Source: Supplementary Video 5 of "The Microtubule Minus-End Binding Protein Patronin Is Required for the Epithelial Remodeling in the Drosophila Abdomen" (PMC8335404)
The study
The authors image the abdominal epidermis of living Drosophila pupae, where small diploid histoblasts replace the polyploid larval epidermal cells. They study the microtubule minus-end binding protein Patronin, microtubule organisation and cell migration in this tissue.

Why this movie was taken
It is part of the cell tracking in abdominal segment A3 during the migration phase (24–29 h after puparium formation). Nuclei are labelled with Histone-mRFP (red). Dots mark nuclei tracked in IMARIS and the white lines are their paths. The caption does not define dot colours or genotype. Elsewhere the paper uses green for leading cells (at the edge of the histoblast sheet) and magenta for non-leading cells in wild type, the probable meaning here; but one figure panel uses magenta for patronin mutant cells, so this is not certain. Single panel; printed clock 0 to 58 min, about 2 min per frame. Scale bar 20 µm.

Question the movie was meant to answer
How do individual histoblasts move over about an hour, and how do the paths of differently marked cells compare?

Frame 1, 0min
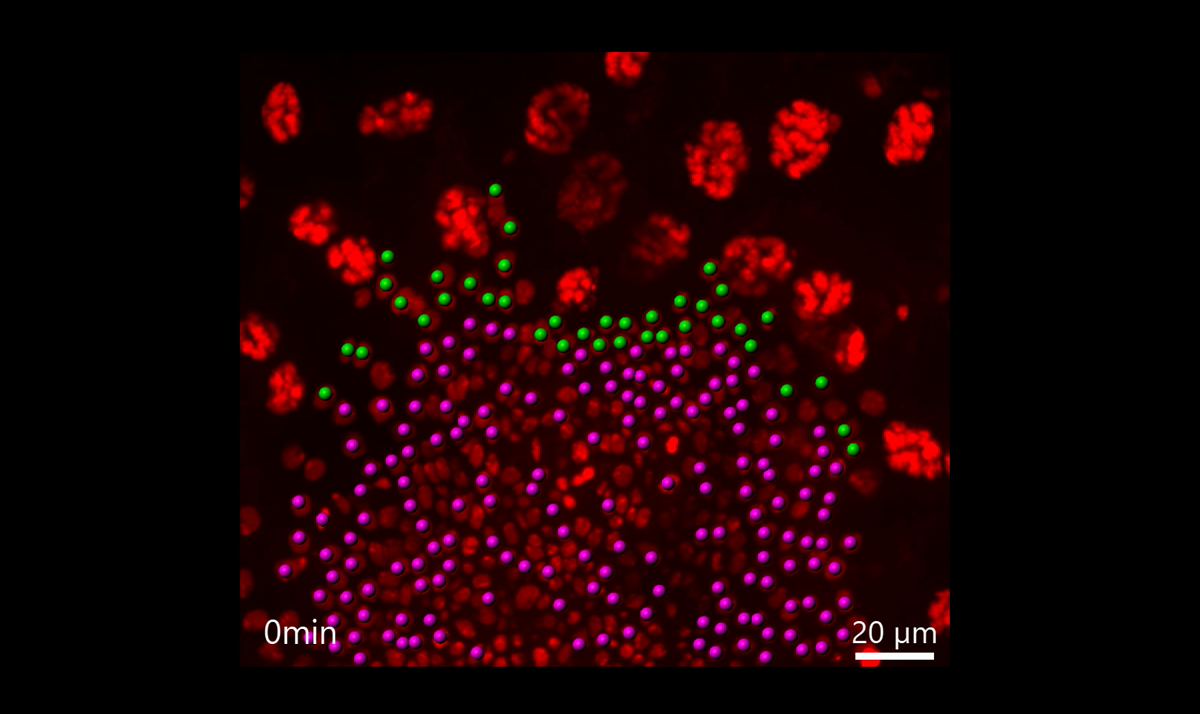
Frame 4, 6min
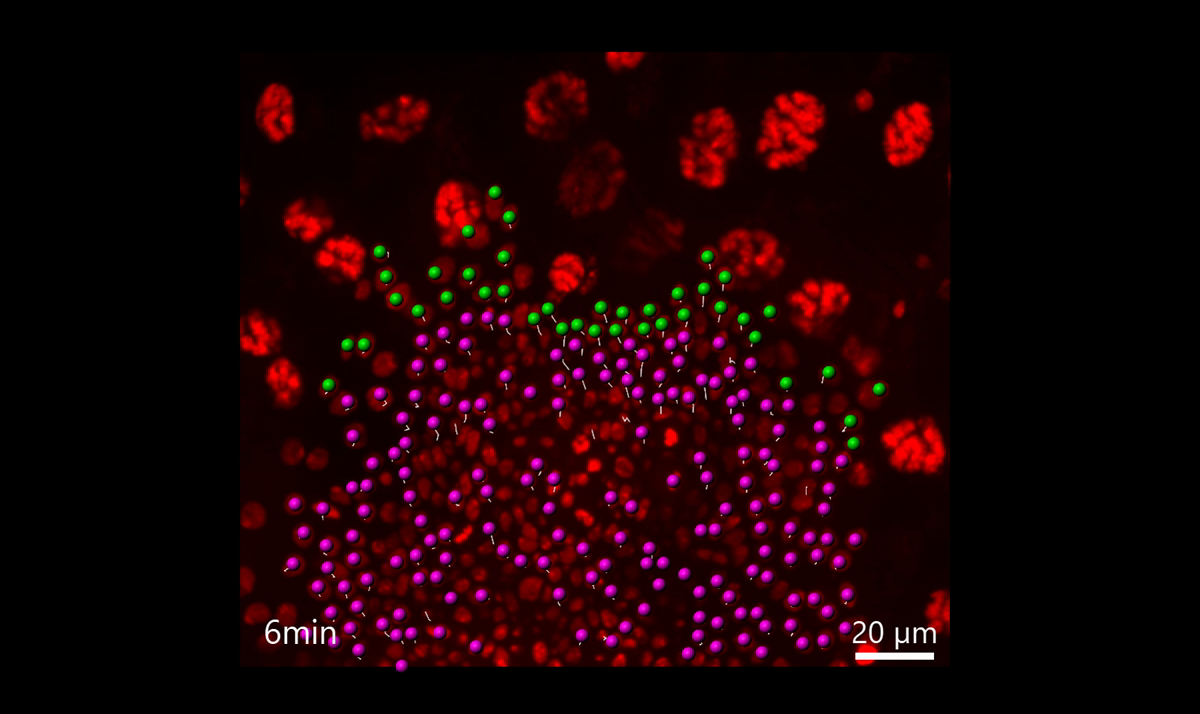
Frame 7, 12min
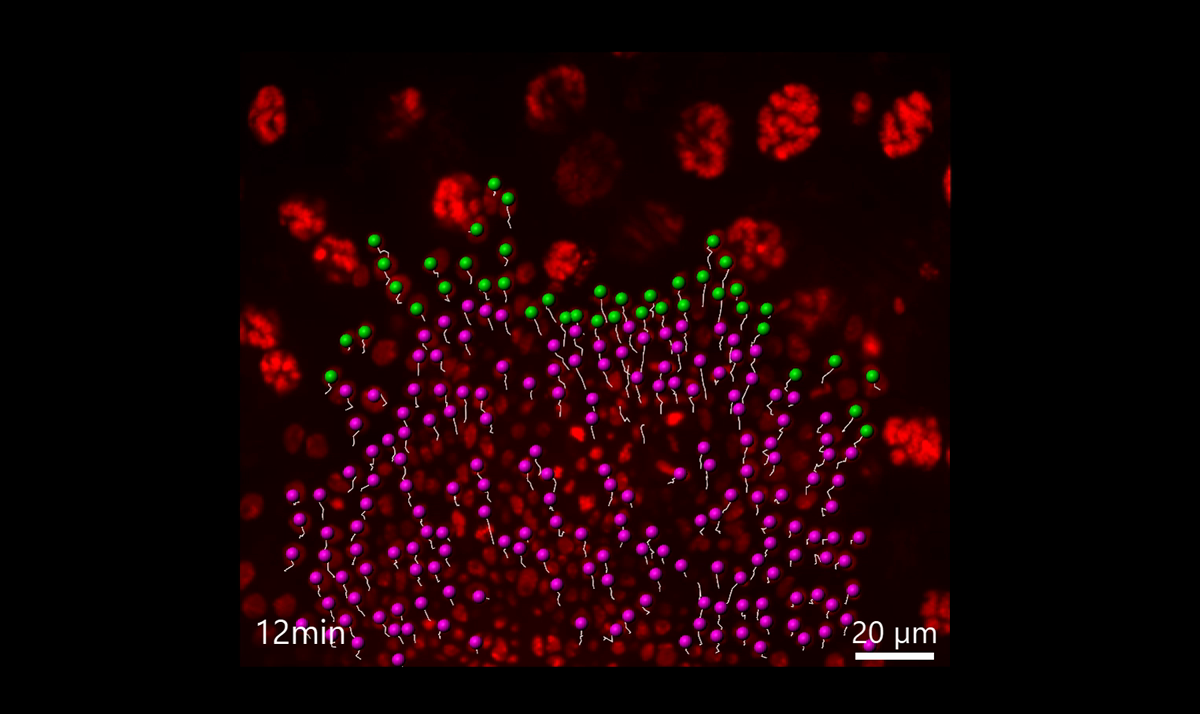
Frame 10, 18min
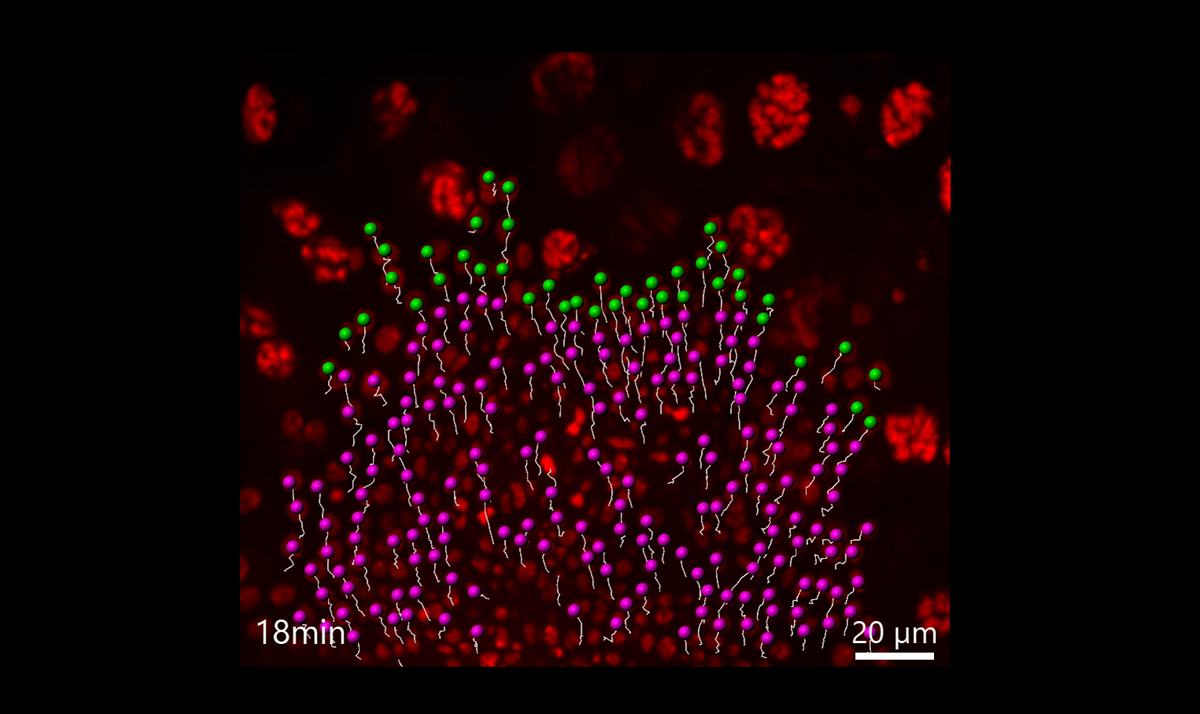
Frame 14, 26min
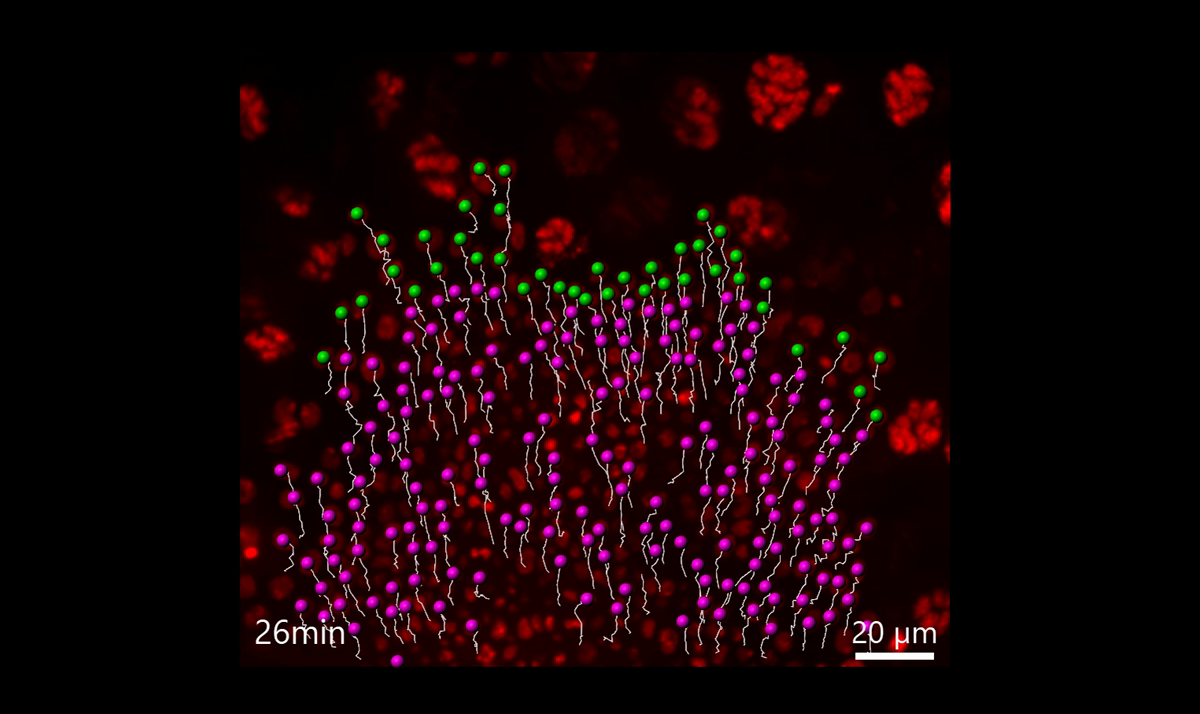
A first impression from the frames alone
Tip cells in both files cycle from tandem to abreast and back, in step with the stall and surge. Seen: in the file beside the larval nucleus at the central edge of the close-up, the first two cells start one behind the other (forward gap about 5 µm). They draw level at about 32-40 min and are in tandem again at about 5 µm by 58 min. The other file does much the same: a gap of about 10 µm closes to almost zero at about 26-32 min, then reopens to about 3-4 µm. The abreast period overlaps the slow phase of the front, and the gap reopens during and after the 42-50 min surge. Inference: two cells side by side may jam in the opening between larval cells, and progress may resume when one takes the lead. Alternatively, a stalled tip simply lets the second cell catch up. Earlier notes described the catch-up in one file but not the full cycle or its repeat in both files. Only two files are available, so coincidence is possible.

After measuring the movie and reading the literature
Second cell catches stalled leader, then drops back
In one finger of migrating fly skin cells (1 of 2 examined) the second nucleus drew level with a slowed leader and then fell behind again, which random stepping could also produce, while in the other finger a tracking dot probably slipped from the front nucleus to the one behind it.

Membranes, depth and more fingers, which would test the cause, are absent from this movie, so the mechanism is untested. What can be counted: the cycle is confirmed on nuclei in one of two fingers, in one movie.

As sheets of small histoblasts replace the larval skin of the fly abdomen, fingers of them push between large larval cells. The first reader saw the two front cells of two fingers go from single file to side by side and back, and proposed that cells abreast jam the opening.

In the right finger the rearrangement is real. The second nucleus trails by about 5 µm, draws level within 1.5 µm at 32-42 min, and trails by 5.2 µm at 58 min. Measuring nuclei instead of dots gives the same curve within 0.31 µm. It is uncommon in the sheet: of 185 overlapping tandem pairs, four closed and two reopened, exactly the two the reader chose. Yet reshuffling this pair's own steps makes such a cycle in 16% of runs, so irregular stepping could suffice.

The left finger is compromised. Masking the dots reveals an unmarked nucleus overlapping the tip. The tip dot is at the front of this pair until about 26 min, lies between the nuclei at 28-40 min, and is centred on the rear one from 42 min, leaving an unmarked nucleus 5-6 µm ahead at the end. The tracking probably slipped between touching nuclei. A true change of leader is not excluded, but the joint outline stays 8.5-9.2 µm long at 26-32 min, when passing would have to occur. With order kept, the finger would be level at about 20-32 min and reopen to 9.6 µm, out of time with the right finger.

The proposed cause is not supported. The right leader slows at about 16 min, still 4-5 µm ahead, and speeds up at 40-42 min, with the gap reopening afterwards. This order rests on one finger. I first also read the lag correlation as support, but ordinary pairs show the same asymmetry; it is largely arithmetic. The front as a whole neither stalls nor surges: 0.39-0.47 µm/min.

The source paper appears to show this movie mirrored in Fig. 5A, with the left finger's pair level at 24 min, without remark in the passages read, and writes of a lack of exchange between cells. The nearest opened result is tip cells in vessel sprouts that slow as followers approach and are replaced. Videos 1 and 4 cannot test it.

What remains is one clean case of a slowed leader caught up and released, and a warning that one leading track in this movie probably changes nucleus. Interest is low.

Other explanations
A. Abreast cells jam and progress resumes when one takes the lead (about 7%). For: the right tip is slow while abreast. Against: slow while still in tandem at 16-28 min, and faster before the gap reopens. The lag test does not help either way.
B. Irregular stepping, no special tip behaviour (a live null). For: surrogates cycle in 16% of runs, and the pairs were chosen after the fact. Against: only 2 of 185 pairs in the sheet do so, and the right tip's slow phase has narrow breakpoints.
C. True leadership exchange in the left file (about 15-20% for that file). For: the late front nucleus looks large and bright like the early rear one, and the 7.2 µm outline at 40 min, at the highest threshold, is close to one long nucleus. Against: at 26-32 min, when the swap would have to happen, the outline is 8.5-9.2 µm, and the jump needed is too fast.
D. The unmarked left nucleus is in another layer, for example a blood cell (about 10%). For: overlap in projection. Against: it stays with the tip for an hour. No depth data.
E. Drift, focus or repeated frames: every frame differs, mean front speed is steady, and right centroids agree with dots.

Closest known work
Nearest opened: PMC6594931 (passages). In endothelial sprouts a tip cell slows, its follower comes close, the tip turns back and the follower leads. Same: slowing comes before the follower's approach. Differs: tissue, hours not minutes, true replacement, no return to tandem. Left as new: one histoblast pair (n = 1) in which the follower draws level and the original leader goes ahead again.
PMC8335404 (opened): source; Fig. 5A shows the left pair level without comment, and the text argues for no exchange.
PMC4654812 (abstract only): models in which tip overtaking is a side effect of sprouting.
PMC3314956 (passages): larval cell migration in this epidermis, including 'traffic jams' of larval cells at the midline; no histoblast tip pairs in the passages read.
PMC4538364 (passages): histoblast nest front speed only, in the passages read.
PMC7132776 (abstract only): pulsatile contraction of larval cells, a possible source of local stalls; not tested here.

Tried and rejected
Lag correlation between tip speed and gap, first taken as evidence that speed leads: rejected, because ordinary pairs and surrogates show the same asymmetry. At zero lag the left dots gave r -0.54, opposite in sign to the right file's 0.39; the corrected left file gives 0.77 at the 8 min lag and 0.06 at zero lag. Left dot gap as a measure of tip order: rejected, the dot changes nucleus. A first outline length merged with neighbours and was redone at three thresholds with neighbours cut out; it is unreliable in a few frames before 26 min and, at threshold 40, after 46 min. Lobe fits at 10-12 min miss the nucleus under the dot. Tissue-wide stall or surge: not found. Videos 1 and 4 as repeats: no comparable nuclei. Five literature searches found no report of histoblast tip-pair cycling, within open titles and abstracts.

